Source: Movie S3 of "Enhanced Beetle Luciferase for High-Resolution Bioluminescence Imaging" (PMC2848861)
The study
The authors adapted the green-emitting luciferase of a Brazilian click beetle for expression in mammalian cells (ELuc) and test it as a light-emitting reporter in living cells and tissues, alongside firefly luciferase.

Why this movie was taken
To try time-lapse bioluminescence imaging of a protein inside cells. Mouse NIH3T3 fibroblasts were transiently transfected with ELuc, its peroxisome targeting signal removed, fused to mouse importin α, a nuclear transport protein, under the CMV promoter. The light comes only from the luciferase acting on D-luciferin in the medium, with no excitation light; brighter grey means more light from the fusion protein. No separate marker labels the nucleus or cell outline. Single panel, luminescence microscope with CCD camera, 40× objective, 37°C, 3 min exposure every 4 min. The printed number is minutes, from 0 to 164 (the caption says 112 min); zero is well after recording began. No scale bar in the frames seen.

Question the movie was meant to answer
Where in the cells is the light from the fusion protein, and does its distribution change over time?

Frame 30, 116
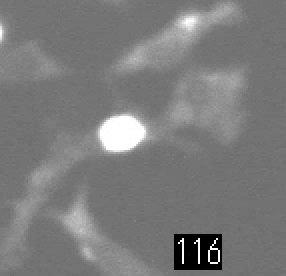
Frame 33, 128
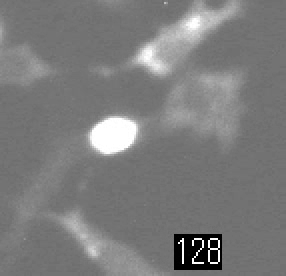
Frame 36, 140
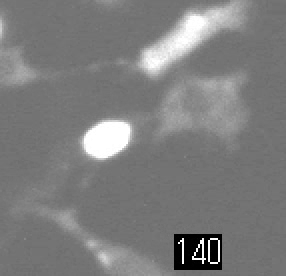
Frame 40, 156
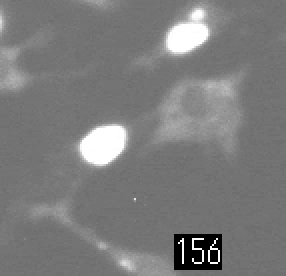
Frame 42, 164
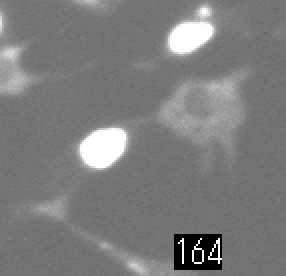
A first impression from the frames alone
A second cell makes the same abrupt switch about 35-40 min after the central cell's second loading. Seen: a mid-body dimmer than both ends persists to 128-132, fills by 140, saturates by 144 and becomes a sharply bounded oval while cytoplasm on both sides drains by 156. The central cell passed through the same order (dim centre at 100, filling at 104, saturated oval at 108). Inference: similar shape and speed in two cells at different times suggests an all-or-none, cell-autonomous transition, not a change in luciferin or temperature, which would affect the whole field together. It could be a threshold in fusion level, Ran charge or stress.

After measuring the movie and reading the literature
A neighbouring cell later fills its nucleus too
In 2 of 5 readable fibroblasts a glowing transport protein moves from the cell body into what looks like the nucleus, the second cell about 36 minutes after its neighbour last did so, but clipped images and only three such events cannot show that the change is all-or-none.

What cannot be shown comes first. Whether the change is all-or-none needs unclipped nuclear light in many cells, and its cause needs a Ran, stress or viability readout. This movie has neither.

Importin α carries cargo into the nucleus and must be exported to work again, so its accumulation there reports a tipped balance between entry and exit. Two of five readable cells show this, with three loadings in all.

The second cell's event is real. At 128 min its mid-body reads 50-55 above background, between ends at about 112-115. It climbs through 132, 136 and 140 min and is clipped at 144, leaving an oval of about 900 px. Over 140-156 min the ends fall from 122 and 92 to 19 and 23, below the display ceiling, so clipping cannot produce the fall. The central cell did likewise at 104-108 min. Drain times overlap, 9.7-12.8 against 10.3-17.7 min, without being constant. The oval being a nucleus is inferred, helped by the targeted controls in Figures 3 and S6.

Separate timing in these two cells is supported. The second cell brightened while the central one drained, and when the second drained by 66-70%, the three non-switching cells changed by -7%, -7% and +11%. Against full independence, the rise of all three flattened together at 140-144 min. It is small, but a weak shared influence, or a slow common stress with different delays, stays open.

All-or-none is not supported. The mid-body is dim mainly beside bright end clumps; against plain cytoplasm the ratio is near 1, and moving the mask changes it greatly. Filling is graded for about 12 min before clipping, and the central cell shows intermediate ratios. High ratios are lower bounds. A single cytoplasmic threshold fits poorly, with loading from about 33, 61 and 85-122 while the right cell holds at 25-32, though unknown thickness weakens that test.

The source paper anticipates the kind of event: 90% of luminescent cells retained the protein in the nucleus, with Ran-gradient collapse and excess expression suggested. The second cell may simply be joining them. Figure 4 crops most of it away and stops one frame before saturation. Figure S8 shows mainly intact fusion. Three key earlier papers could not be opened, so whether differing timing between cells is already described is unknown. The other movies cannot test this.

Verdict: a genuine further example of a known behaviour. It argues against one abrupt field-wide trigger, in two cells only.

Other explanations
1. Shared abrupt trigger (luciferin, temperature, medium): about 0.08. The second cell brightens while the central one drains, and 3 of 3 non-switching cells show no comparable fall at 140 min. For: the small common flattening at 140-144 min. A shared slow stress with different delays per cell is not excluded.
2. A common cytoplasmic threshold: 0.15. Loading starts at about 33 and 61 (central tail) and 85-122 (second cell's ends); the right cell sits at 25-32 for over 40 min and the left reaches 43-61 without an obvious filled nucleus. Thickness is unknown, so total protein or rate of rise could still matter. For: light is detectable about 50-60 min before first loading in both switching cells; the right and lower-left cells wait longer without loading.
3. Rounding up or focus change: 0.1 as whole cause. For: the cell shrinks from 5107 to 3554 px while draining, and brightens overall at 120-140 min; part of that area loss is the cytoplasm dimming. Against: both ends fall four- to six-fold beside a stable sharp oval.
4. Display clipping: real; it exaggerates abruptness and edge sharpness but cannot cause the cytoplasmic drain.
5. Early death or energy loss with nuclear retention: 0.15, untested; the cell is followed only 20 min afterwards.

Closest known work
Nearest paper opened: PMC2848861, the source itself. Same: nuclear accumulation of this fusion, retention in most luminescent cells, Ran/overexpression explanation. Left as new: only the timing of one further cell, a 36 min lag with its neighbour, and bystanders not falling at the same moment.
PMC3694919 (opened): importin α in stress granules after stress; its reference list names the three papers below. A different event.
PMC2172376 (Miyamoto 2004; tried, not open): title says cellular stresses cause nuclear accumulation of importin α and an import block. Through the source paper only: GFP-importin α enters the nucleus reversibly after UV, through Ran-gradient collapse, and moderate expression is needed for cytoplasmic retention. Differences between cells in timing could not be checked.
PMC3252573 (Yasuda) and PMC11131674 (Kodiha 2008): tried, not open; titles only.
PMC6814788 and PMC7757817 (search listing only): Ran-gradient regulators.
PMC13057339 (opened): searched for nuclear retention and stress, no match.

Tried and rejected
Integrated light as a conservation test: the second cell falls from 335k to 222k, but the nucleus is clipped, so this is only a lower bound. Exponential half-times (4.5-17.8 min) depend on the part of the cell sampled. Moving the nuclear mask to test the pre-switch ratio left it unresolved: 68-136 at 140 min. The lower-left cell's round patch at 108 min was considered as a third partial loading, but becomes a triangular neck by 112-116, so probably cell shape. That cell's 35-48% fall after 148 min came as it moved out of the measuring box, with no bright oval seen. The central tail box rises again to 17-22 after 156 min, when the neighbouring process lies in it, so it is not read as a second unloading. The 36 min lag is a single interval.

